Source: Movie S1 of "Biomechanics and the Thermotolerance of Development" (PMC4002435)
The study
The authors ask how embryos of the frog Xenopus laevis manage to develop normally over a range of temperatures. They measure tissue mechanics, electrically induced contractions, actin dynamics and the timing of tissue movements, and compare the data with simple viscoelastic models.

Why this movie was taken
It shows whole, living embryos gastrulating at two temperatures within the normal range. Left panel, 16°C, filmed every 2 min; right panel, 26°C, filmed every 1 min. Each panel shows one embryo seen from the vegetal pole, rotated so that dorsal is at the top, starting at the late blastula stage. Images are greyscale, from an inverted microscope with a 2.5× lens; no fluorescent marker or drug is described for this movie. Playback rates were adjusted and the two sequences aligned to a common developmental event, so each panel has its own clock (hr:min) and the clocks need not agree. Contrast was adjusted. Scale bars 250 µm.

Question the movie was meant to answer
How do the surface tissues move during gastrulation at each temperature, and how do the course and timing of these movements compare?

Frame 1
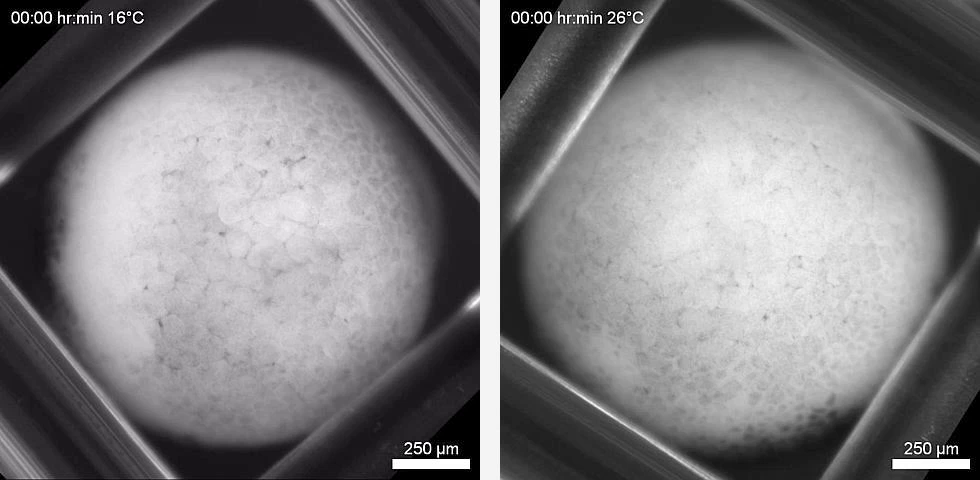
Both embryos are late blastulae, with their surface still a continuous epithelium and no blastopore yet. We look onto the vegetal pole, where large, yolk-filled cells will become endoderm. Pale yolk and dark cortical pigment provide the contrast. In the 16°C embryo, big polygonal vegetal cells meet at borders marked by scattered dark specks, probably pigment gathered at cell junctions, while smaller cells lie toward its margin. The 26°C embryo shows a similar pale vegetal field, with smaller, more pigmented cells toward its ventral edge. Neither has the dark arc of constricted cells that would mark the dorsal lip.

In Xenopus gastrulation generally, bottle cells constrict their apices with actomyosin, first dorsally and then around the circumference. Vegetal cells move inward, the marginal zone rolls inside over the lip, and the animal ectoderm spreads by epiboly. Convergent thickening and convergent extension help narrow the blastopore ring around the yolk plug until it closes.

Warmth should speed the cell cycle, actin turnover and motor activity, but the movements also depend on the balance between force and tissue stiffness and viscosity. The comparison asks whether the 26°C embryo runs the same sequence faster or whether its course changes. This single frame cannot show rates yet.

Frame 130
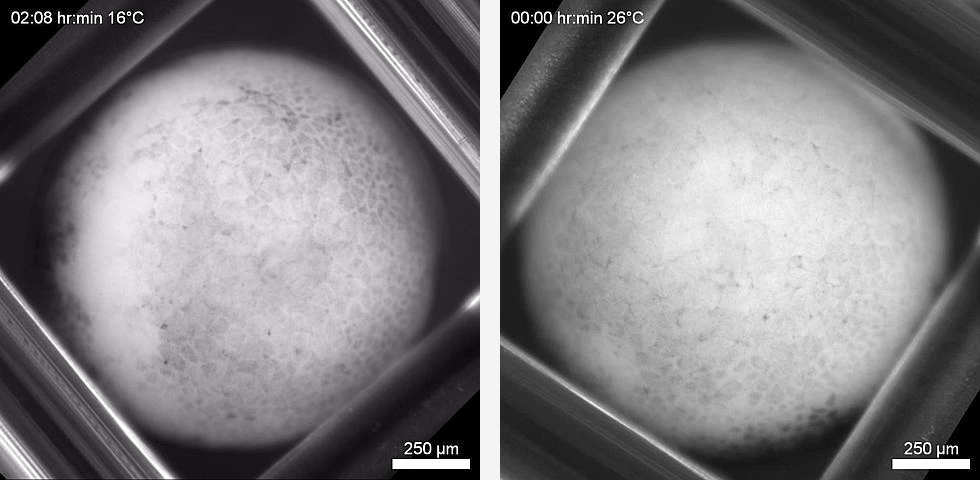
The 16°C embryo is starting to gastrulate: its first bottle cells are constricting their apices on the dorsal side. As each apex shrinks, its cortical pigment is packed into a smaller area, so the cell darkens. A few dark cells stand out among the small dorsal marginal cells by about 01:24. A faint line appears by 01:48, and by 02:08 it is a broken, jagged arc. This patchy start suggests that cells contract individually before linking into a continuous lip. Actomyosin probably drives it, though nothing here labels it.

Before this, smaller pigmented cells had become more prominent along the dorsal margin, over the first hour or so. Surface spreading toward the vegetal pole is a likely contributor. The large vegetal cells now show finer outlines, probably through continued division. No deep groove or yolk plug is visible yet.

The 26°C sequence is held at 00:00 for alignment, so its stillness says nothing about warm development.

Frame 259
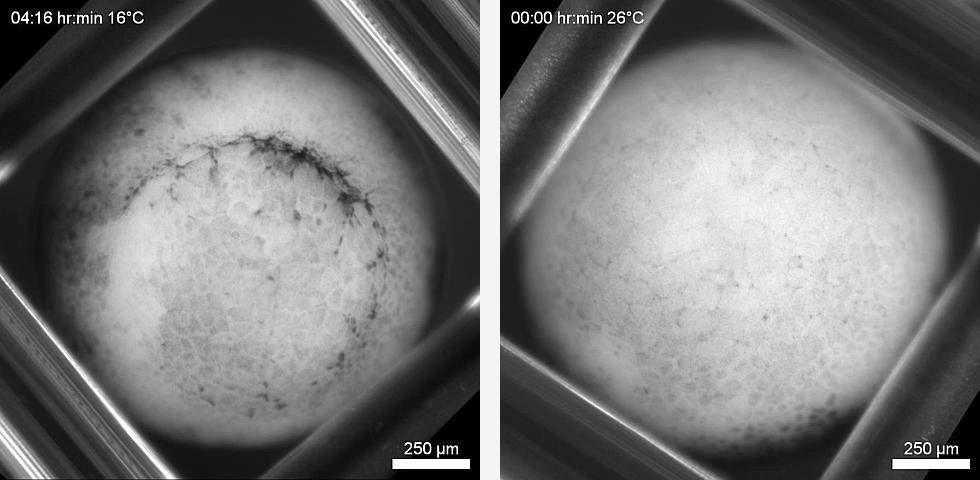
The 16°C embryo has joined its scattered bottle cells into a continuous dorsal lip, and apical constriction is now spreading around the future blastopore. By 02:52 to 03:12, many small dorsal cells had darkened as a loose patch. Between 03:36 and 04:16 that patch condensed into a narrow, dense arc, as expected if neighbouring apices shrink together and gather their pigment. Dark streaks running from the arc into the yolky cells suggest that shrinking apices pull on their neighbours. Constriction extends along both flanks, and from about 03:35 separate dark cells dot the ventral side, roughly 2 h after the first dorsal ones, so the ring there is still individual cells, as the dorsal lip was at first.

The lip has also moved roughly 150 µm toward the vegetal pole, with a smooth, pale marginal surface following it and pigmented cells advancing on one flank. Central vegetal cells stay within about 15 µm of their places, while ventral ones move 25–55 µm the opposite way, so the margin converges on the pole and the embryo is not simply turning. Epiboly and bottle-cell contraction probably both contribute; in other Xenopus work the vegetal epithelium also constricts moderately as the yolky mass beneath it narrows (PMC5589415). Nothing at the surface shows inward rolling yet.

The 26°C sequence is still held at 00:00.

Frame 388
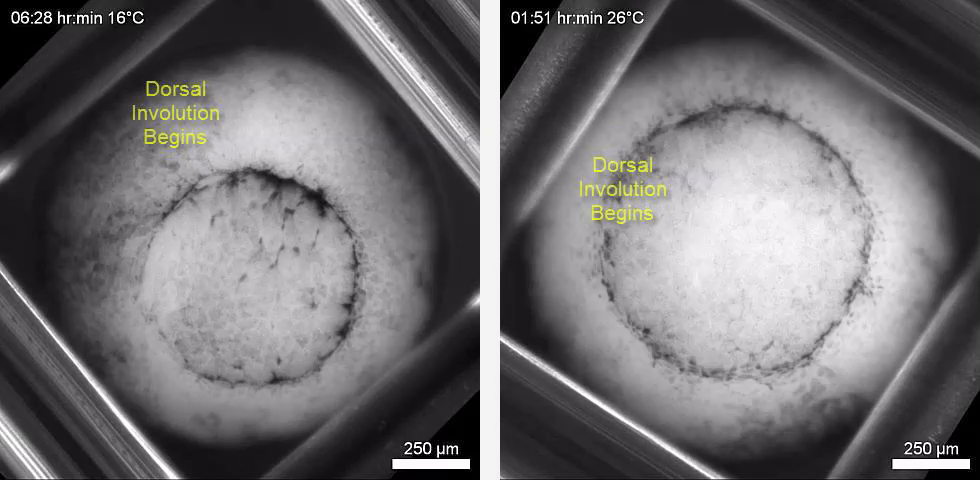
Both embryos have now encircled their vegetal endoderm with bottle cells, and the authors' labels mark the start of dorsal involution. In the 16°C embryo, separate ventral clusters join the flanks between about 05:00 and 06:04, leaving one side faint, while the ring narrows from roughly 850 to 700 µm. Dark strands from the dorsal lip lengthen into the yolky cells, consistent with continuing pull.

The 26°C embryo, now running, first shows more small pigmented cells around its margin. Its bottle cells also start dorsally: two dark patches appear near the dorsal edge at about 00:45–00:53, one flank joins by 01:11–01:17, and ventral cells darken from about 01:15. A nearly complete ring appears by 01:29 and sharpens by 01:51, still about 870 µm wide. Constriction thus takes roughly half an hour to spread from dorsal to ventral, against about 2 h at 16°C, so the order is kept and the spread is about four times faster. Visible dorsal constriction precedes the involution label by about 50 min, against some 4.7 h at 16°C. Warmth probably speeds both the signal that triggers constriction and the actomyosin that performs it, but neither is labelled here. The warm embryo's dorsal side begins near the limb, so its true onset could be slightly earlier, and with one embryo each, individual variation could contribute.

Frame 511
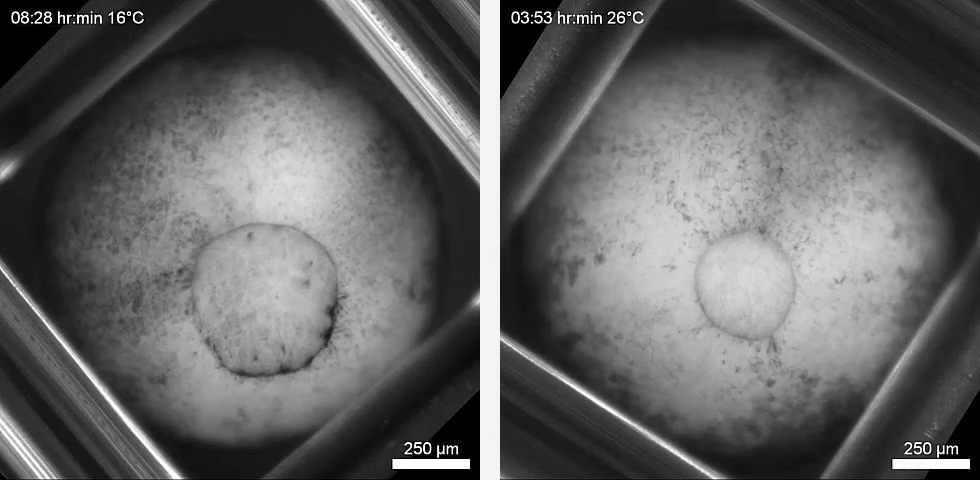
Both embryos are now rolling their marginal zone inward and closing the blastopore over the vegetal endoderm, leaving a yolk plug. The bottle cells leave the surface in dorsal-to-ventral order, as expected if involution carries them inside. At 26°C, the dorsal dark rim clears by 02:31 and the flanks soon after. The ventral rim, labelled as starting involution around 02:51 to 03:11, clears by 03:33. Involution thus follows the same dorsal-first order in which these bottle cells formed.

The warm blastopore narrows from about 850 to 320 µm, against 690 to 470 µm at 16°C: over twice as fast. In both, the dorsal lip advances much farther than the ventral. In the cool embryo it covers the dark-streaked yolky cells, while bottle cells persist ventrally and on one flank.

At 26°C, pigmented surface cells gather in a wedge above the dorsal lip, consistent with epiboly and convergent extension. Convergence around the ring probably drives closure in both, but the deep tissues are hidden.

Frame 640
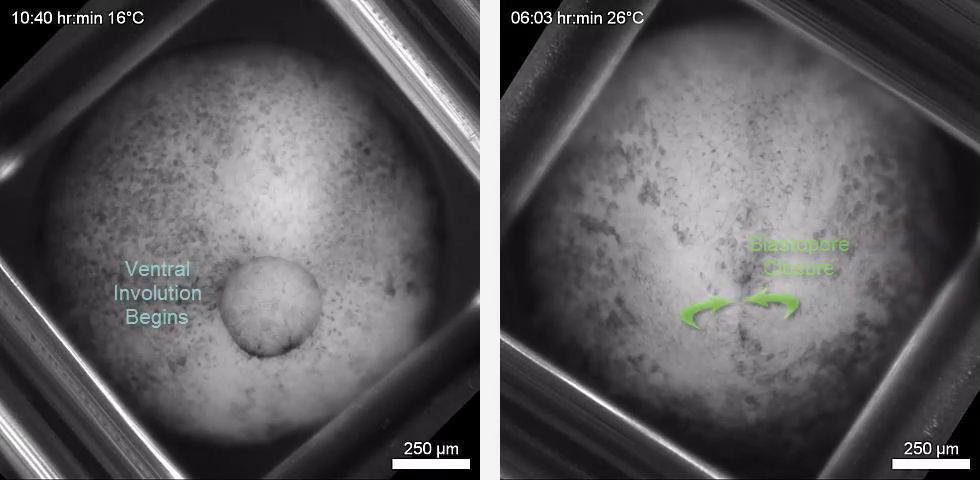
The warm embryo has now closed its blastopore, while the cool one is only starting ventral involution. At 26°C, the lips pinch together mainly from the two flanks: the yolk plug narrows from about 320 to 85 µm across by 05:19 but still measures about 130 µm dorsoventrally, so the ring turns from near-round to oval, then to a midline slit by 05:41. Dorsal pigmented surface cells also gather toward the midline, as expected if mediolateral convergence drives this final closure, though deep cell intercalation is not visible.

At 16°C, the blastopore narrows steadily from 465 to 320 µm. Its remaining flank bottle cells leave the surface and the streaked yolky cells are covered, leaving a rounder, cleaner plug with only a thin ventral dark rim. The ventral lip now advances roughly 65 µm, against 110 µm dorsally.

The cool embryo takes about 4 h from dorsal to ventral involution, against 1–1.3 h in the warm one, yet begins ventral involution at a smaller blastopore diameter. The order is conserved, but stage spacing is not simply rescaled in this pair.

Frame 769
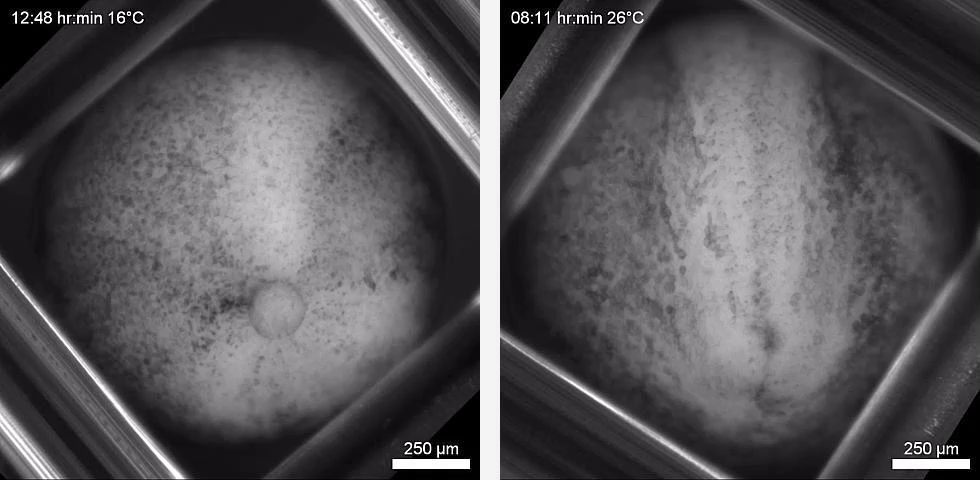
The warm embryo has moved from closing its blastopore to extending its back, while the cool one is still closing. At 26°C, the dorsal surface narrows and lengthens together: one pigmented patch goes from about 315 to 165 µm from the midline, while its spacing from a patch nearer the blastopore grows roughly 1.5-fold. The pigmented dorsal end of the closed blastopore is carried some 200 µm ventrally; cells on its ventral side move the same way by about 130 µm or more, so slight turning of the embryo may add to the shift but cannot explain the narrowing and stretching. This is convergent extension, probably driven by mediolateral intercalation of neural and underlying mesodermal cells, hidden here. By 07:49 to 08:11, a pale band about 450 µm wide has sharp, dark anterior flanks, probably the neural plate starting to form folds.

At 16°C, the ventral dark rim disappears by about 11:44 as ventral involution proceeds, and the plug shrinks from 320 to 180 µm. Its lips advance more evenly than before, about 80 µm dorsally and 55 µm ventrally, keeping it round. The warm embryo went from a similar 320 µm opening to a slit in under 2 h.

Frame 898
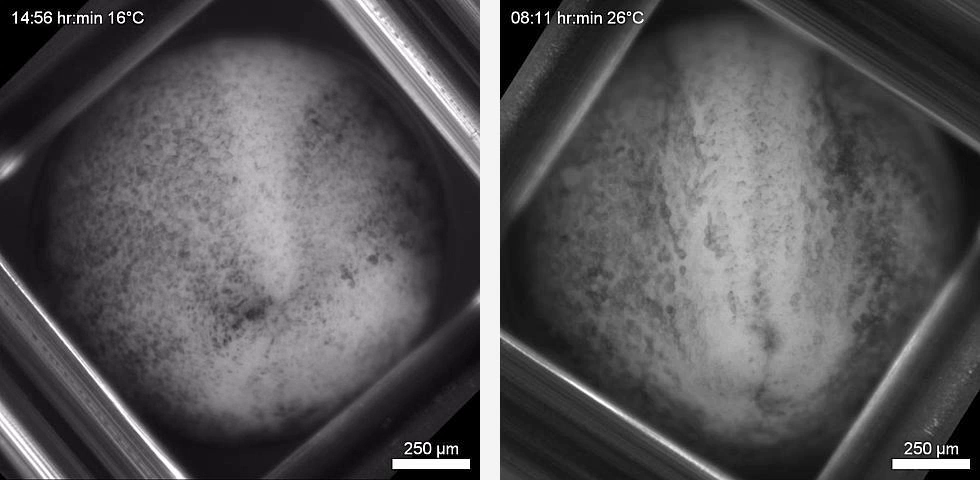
The cool embryo is in the last stage of closing its blastopore, but a small yolk plug is still exposed. The plug shrinks steadily from 180 to about 120 µm by 13:48, staying nearly round. By 14:16 it is a slightly narrowed oval, roughly 95 µm across and 125 µm dorsoventrally, and by 14:56 about 60 by 80 µm. Its pale yolk also dims, probably as it sinks beneath the lips. The late change from circular narrowing to a dorsoventral oval resembles the warm embryo's ending, but it appears at a smaller opening and is milder: the warm plug was already oval at a width of about 180 µm and ended as a long midline slit.

Pigmented cells on both flanks of the blastopore move some 60 µm toward the midline, and a patch farther forward shifts about 70 µm medially and moves away from the closing lips. The pale dorsal band also narrows, so convergent extension is probably under way before closure is complete, driven by hidden deep-cell intercalation. No neural fold edges are visible yet.

More than 4 h after its opening measured 320 µm, the cool blastopore has not quite shut, whereas the warm one closed from that size in under 2 h. The warm sequence is held at 08:11.

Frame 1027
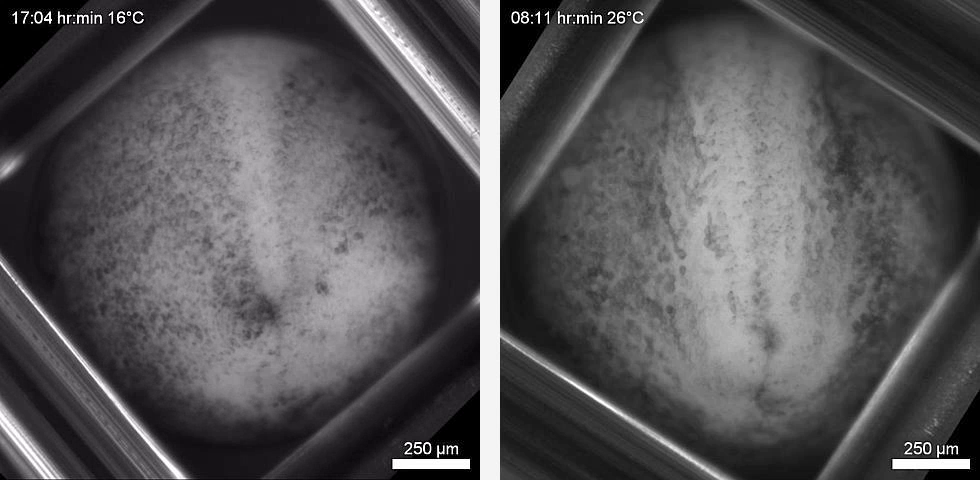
The cool embryo has now closed its blastopore, internalising the last surface endoderm, and keeps narrowing and lengthening its back, as the warm one did. The remaining yolk plug shrinks to a faint remnant by about 15:12 and is gone by roughly 15:20–15:30, just before the authors' closure arrows at about 15:36. From ventral involution to closure the cool embryo takes nearly 5 h, against about 2.4 h at 26°C, a twofold slowing, whereas the dorsal-to-ventral involution interval was slowed almost fourfold.

Two pigmented patches on one flank each move roughly 90–105 µm toward the midline, while their spacing along the axis about doubles, from 60 to 130 µm. A patch on the opposite flank moves about 80 µm inward, and dark cells gather at the closure site. The pale dorsal band narrows from about 200 to 150 µm. Convergence from both sides paired with axial lengthening points to convergent extension, probably powered by hidden mediolateral intercalation in the neural plate and mesoderm. The inward movement continues through closure at a similar pace, so sealing the blastopore does not interrupt it.

No sharp neural fold edges have appeared about 1.5 h after closure. The warm embryo showed them only some 2.2–2.5 h after closing, so the cool sequence cannot yet say how much this next stage is slowed. The warm sequence remains held.

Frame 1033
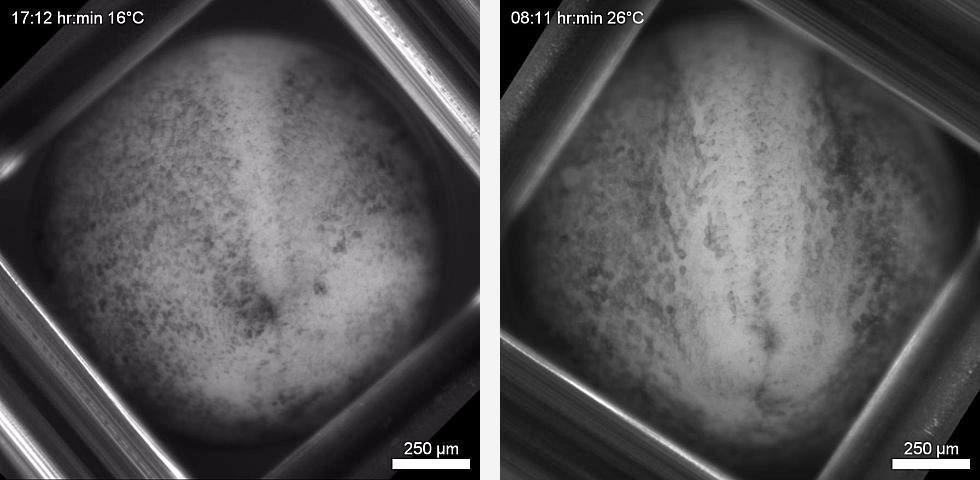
The cool embryo did not visibly change stage in these 8 min. Its two pigmented flank patches shift only about 5 µm toward the midline, close to the limit of what can be measured, but this fits the earlier pace of roughly 0.7–0.8 µm/min. Convergent extension therefore probably continues as slow, steady tissue flow, with no sudden contraction visible at the surface. The pale dorsal band still tapers to the closed blastopore, without neural fold edges; the sequence ends less than 2 h after closure, probably too soon to show them.

The warm embryo remains held at 08:11. Across this pair, the order of surface movements is conserved, while the slowing differs between steps: about four- to fivefold up to ventral involution, but only about twofold from then to closure.

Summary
Gastrulation carries yolky vegetal endoderm inside while marginal and animal tissue covers the surface; actomyosin and cell intercalation probably supply the force, though neither is visible here. At 16°C, scattered bottle cells began constricting dorsally at about 01:24–01:36, joined into a lip by 04:16 and nearly encircled the endoderm by 06:04. Dorsal involution was labelled near 06:16–06:36 and ventral involution near 10:28–10:48. The yolk plug stayed nearly round until about 13:50, became a mild oval and disappeared at about 15:20–15:30, matching the authors' closure arrows at 15:36. Dorsal tissue narrowed and lengthened before and after closure, until 17:12, as in convergent extension.

At 26°C, dorsal bottle cells darkened at about 00:45–00:53, ventral ones from about 01:15, and a nearly complete ring formed by 01:29. Dorsal involution was labelled near 01:39–01:59 and ventral near 02:45–03:05. The blastopore pinched to a midline slit by 05:41. Convergent extension followed, with probable neural plate edges by 07:49–08:11.

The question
The movie answers this partly. Both embryos ran the same order: dorsal constriction, encirclement, dorsal then ventral involution, closure and axial extension (16°C: 04:16, 10:40, 14:56, 17:12; 26°C: 01:51, 06:03, 08:11). The cool embryo was slower throughout, but unevenly: about four- to fivefold from first constriction to dorsal involution (4.7–5 h against 50–70 min), almost fourfold from dorsal to ventral involution (4.2 against 1.1 h), and about twofold from ventral involution to closure (4.8 against 2.4 h). From dorsal involution to closure the overall ratio is about 2.5. Other frog work also found that developmental intervals differ in temperature dependence, with activation energies of about 57–96 kJ/mol (PMC8377445), which would give roughly 2.2- to 3.8-fold over these 10°C. The order is clear; the ratios are not firm. There is one embryo per temperature, orientation differs, and onset is hard to judge near the limb. Deep movements and forces are unseen, and the cool sequence ends before neural folds.

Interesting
1. The slowing eased at ventral involution. Bottle-cell constriction spread from dorsal to ventral in about 2 h at 16°C and half an hour at 26°C, a roughly fourfold difference shared by the neighbouring steps, whereas ventral involution to closure slowed only twofold. Early steps may depend on more temperature-sensitive signalling or cell contraction, and late ones more on tissue mechanics. Confidence is moderate for the ratios in this pair, low for the cause. Test: time each step in sibling embryos at several temperatures, and shift temperature at ventral involution.

2. Ventral involution began at a smaller blastopore at 16°C (about 320–340 µm) than at 26°C (about 520–600 µm). Its timing may therefore not be set by blastopore size, and lip advance and involution may be separable. Confidence is moderate for this pair, low in general. Test: track ventral mesoderm with a lineage dye in many embryos.

3. Both embryos ended with flank-to-flank narrowing, but the warm plug was clearly oval by a width of about 180 µm and became a long slit, while the cool one stayed round to about 120 µm and was then only mildly oval. In explants, convergent thickening acts first and convergent extension takes over increasingly, and embryos with thickening alone close symmetrically (PMC5896886, PMC9064293), so the balance between the two may differ with temperature. Confidence is moderate for the shape change, low for the cause. Test: laser-cut the lips at different positions, or block intercalation by disrupting planar cell polarity.

